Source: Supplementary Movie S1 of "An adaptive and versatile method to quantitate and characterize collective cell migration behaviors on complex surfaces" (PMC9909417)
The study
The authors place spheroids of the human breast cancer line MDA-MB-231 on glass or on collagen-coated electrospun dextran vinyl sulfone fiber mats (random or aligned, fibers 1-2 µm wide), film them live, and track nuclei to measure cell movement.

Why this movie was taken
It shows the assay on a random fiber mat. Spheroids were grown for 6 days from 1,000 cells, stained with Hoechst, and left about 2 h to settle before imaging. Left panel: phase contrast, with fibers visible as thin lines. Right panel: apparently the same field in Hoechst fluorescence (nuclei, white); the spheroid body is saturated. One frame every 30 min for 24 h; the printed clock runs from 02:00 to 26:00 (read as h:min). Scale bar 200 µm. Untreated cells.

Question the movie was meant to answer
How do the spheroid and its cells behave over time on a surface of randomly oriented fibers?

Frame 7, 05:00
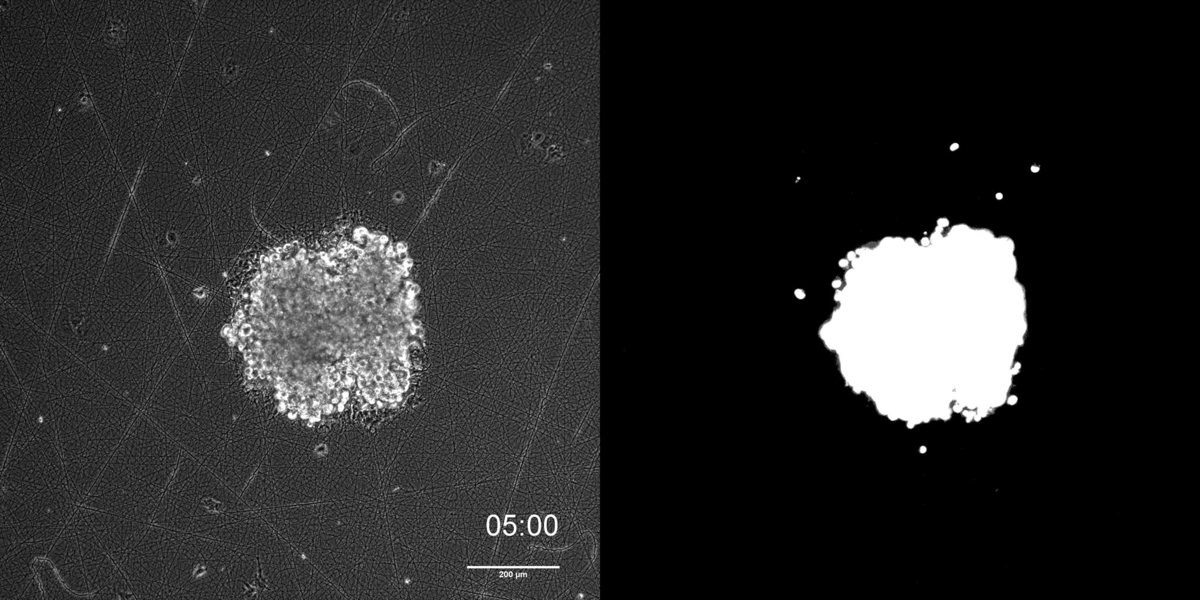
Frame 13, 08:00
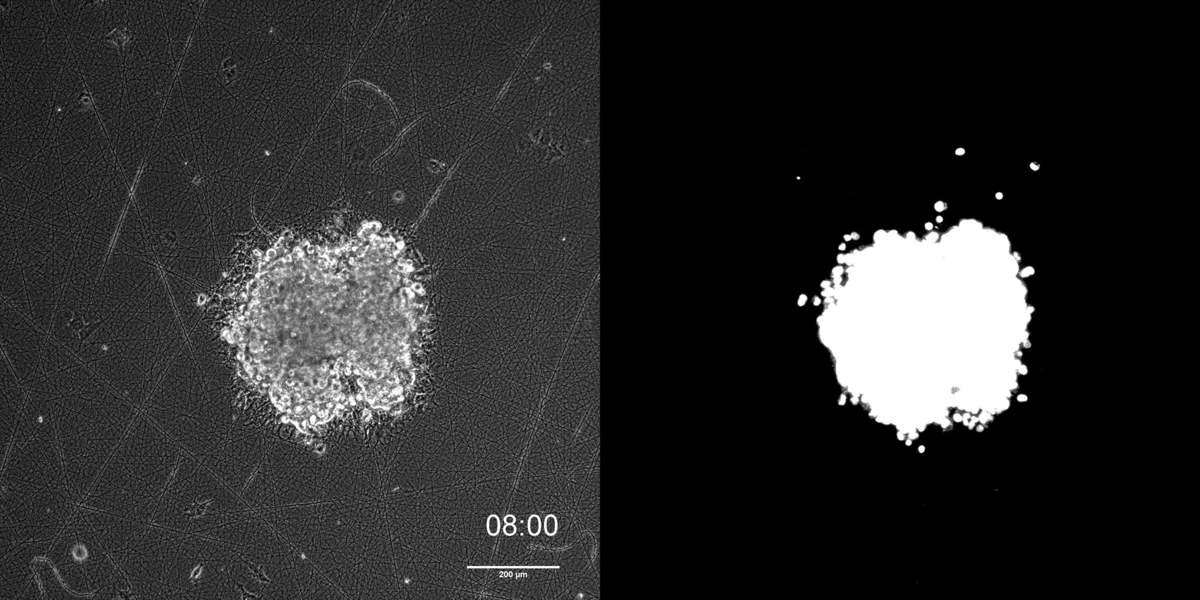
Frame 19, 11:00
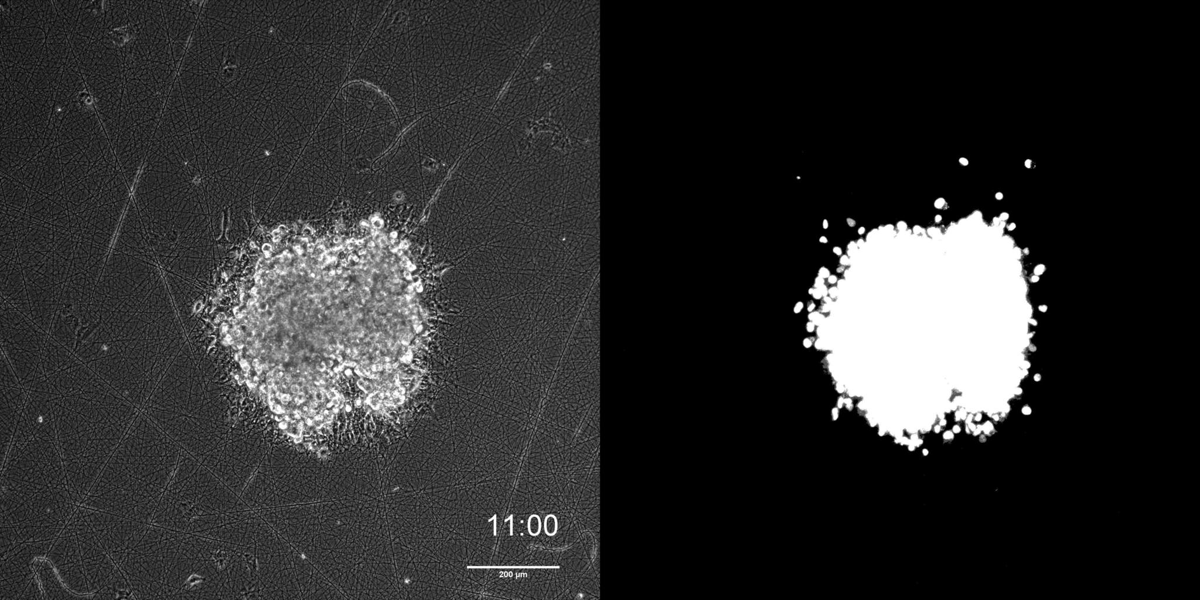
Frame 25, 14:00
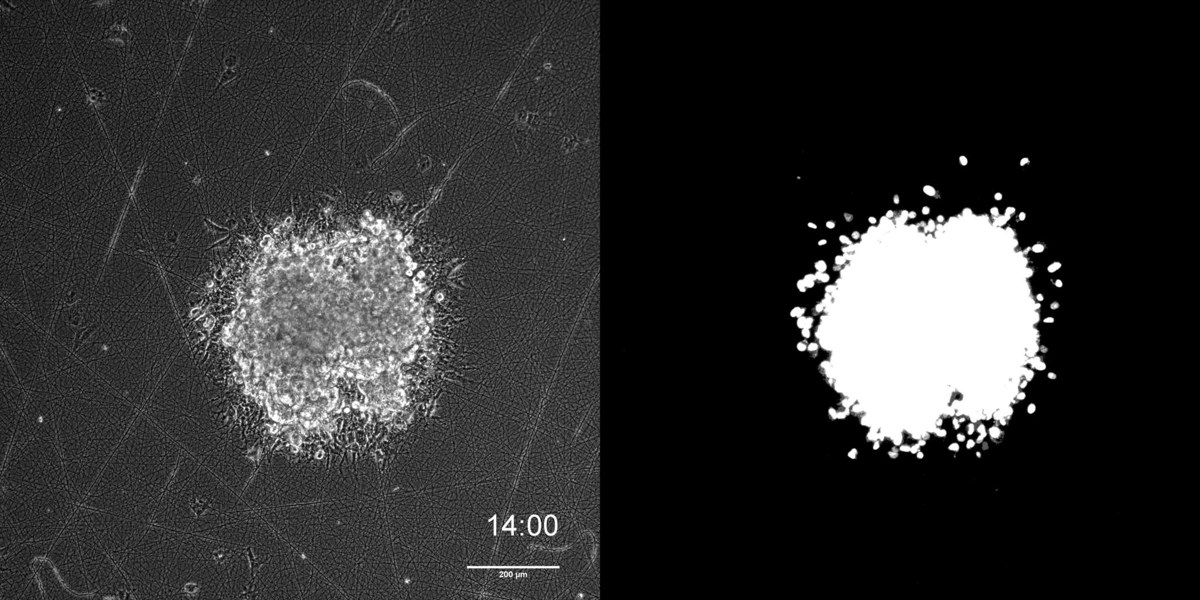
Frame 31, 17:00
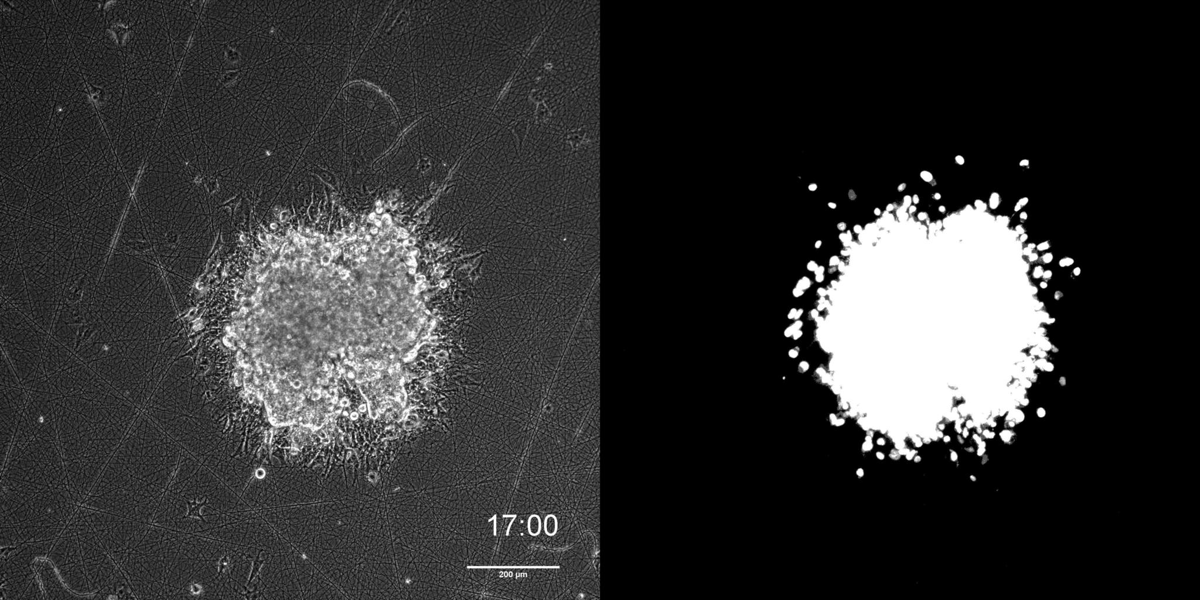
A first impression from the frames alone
The spheroid may be opening along a pre-existing seam between two lobes. Seen: the outline is already notched above and below at 02:00-03:00. A small gap opens in the saturated Hoechst at the lower notch by 02:30, enlarges to about 14:00 and lengthens into a crack-like line. From about 17:00, and clearly by 23:00, separate gaps open just inside the upper edge on nearly the same axis. In late phase frames (24:30-26:00) the dark core looks divided by a paler line running between the notches. Inference: the aggregate may have formed from two fused masses, or hold a weak plane, and rim traction opens this seam while the rest stays cohesive. The notes treat the lower and upper gaps separately, as local thinning.

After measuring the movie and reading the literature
Old spheroid notches persist; no core split shown
In one filmed ball of breast cancer cells, a cleft below and a notch above were present from the start, the lower cleft widened in the first six hours and gaps stayed near both places as the ball spread, but no measurement shows the ball splitting through its middle.

This concerns one spheroid. The tests that would decide its history (unsaturated stacks, images before transfer, labelled fusion pairs, replicates) cannot be run from these files. In the two independent spheroids available, neither gives a clear repeat, and one of those tests is spoiled by drawn tracks.

The spheroid is not round when filming starts. Its outline is notched at the top (about 95°) and bottom (about 287°). The first reader is right that later gaps lie near both: the lower at 287-291°, the upper at 75-102°. The starting outline matches the later inner edge better than about 99% of rotations. Gaps in two other parts of the rim are as large by the end, so the axis is favoured but not exclusive.

A seam opening through the body is not supported. The gap tips did not approach each other overall: 354 µm apart at the start, 366 µm at the end. Each did move inward for a time, the lower by about 30 µm early and the upper by about 40 µm late, which is the best evidence for the reader. The rim advanced about 50 µm, making the cleft look longer. Tracking found a clear jump at the visible lower cleft, mostly in the first 6 h, so the method can see opening. Across the core the largest step does lie near the axis (8.7 px), but it barely exceeds another step (8.0 px), and stretch along the axis (0.31) was no smaller than across it (0.25). The pale line is the strongest ridge in frames 47 and 49, yet an equal one exists in frame 1 at another position, and other directions win in between.

Figure 1C shows the same spheroid with another Hoechst display. At t = 0 the lower gap, a faint line running inward from it, and specks under the upper notch are already there. The saturated movie display hides them, so the gaps did not all arise during filming. The text read says nothing about them.

The likely story is ordinary: a lumpy aggregate landed with its clefts, the lower one widened briefly, and spreading carried both outward. That part is inference; no force, adhesion or formation history was measured. The nearest paper opened reports loose side aggregates of undetermined origin in 9 of 29 spheroids of this line. What is new here is small: in one spheroid, late gaps lie near the starting notches. Hidden partial thinning of the core remains possible.

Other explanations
1. Two fused masses with a weak plane. For: opposite notches, two-part look at t = 0, late upper gap moving inward, frame 47-49 ridge. Against: no distinct step in core movement, no net approach of the tips. One seeding per V-bottom well is neutral. Seam opening through the core: about 0.08. Fusion as the origin of the notches without later core opening: about 0.3, compatible with the best explanation, untested.
2. Display saturation hiding gaps early. For: Fig. 1C shows the gap at t = 0 and movie frame 1 does not. Against as sole cause: phase shows the cleft and its flanks separate. Sole cause about 0.1; contributor about 0.6.
3. Rim thinning at random that happens to fall on one axis. For: gaps in two other sectors are as large at frame 49. Against: rotation test (0.3-1.4%). About 0.1.
4. A fibre guiding the cleft. Not tested by measurement; none is obvious along the axis in Fig. 1C. About 0.05.

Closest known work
Nearest opened: PMC13768457 (passages): MDA-MB-231 spheroids in basement membrane extract; 9 of 29 had loose peripheral aggregates of undetermined origin, which invaded before the compact core. Same: line, and an uneven start shaping later behaviour. Differs: 3D matrix, compaction, no notch tracking.
PMC7387529 (passages): pairs of spheroids fuse roughly like viscous drops. Same: necks between fused masses. Differs: other cells, floating, no reopening.
Not opened, abstract openings only: PMC13116449 (loosely adhered MDA-MB-231 spheroids); PMC12442610 and PMC11078555 (spreading and cell escape).
Left as new: only that in this one spheroid late gaps lie near the initial notches. No paper on reopening of a fusion plane during spreading was found in six searches.

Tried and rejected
Pale-line ridge test: not one stable line across frames. Coarse box tracking suggested the right lobe leaves the middle; dense profiles show a roughly smooth gradient. A first dense tracking run gave no output and was redone. Glass outline test spoiled by drawn tracks. Drift rejected: background templates moved 1 px or less.

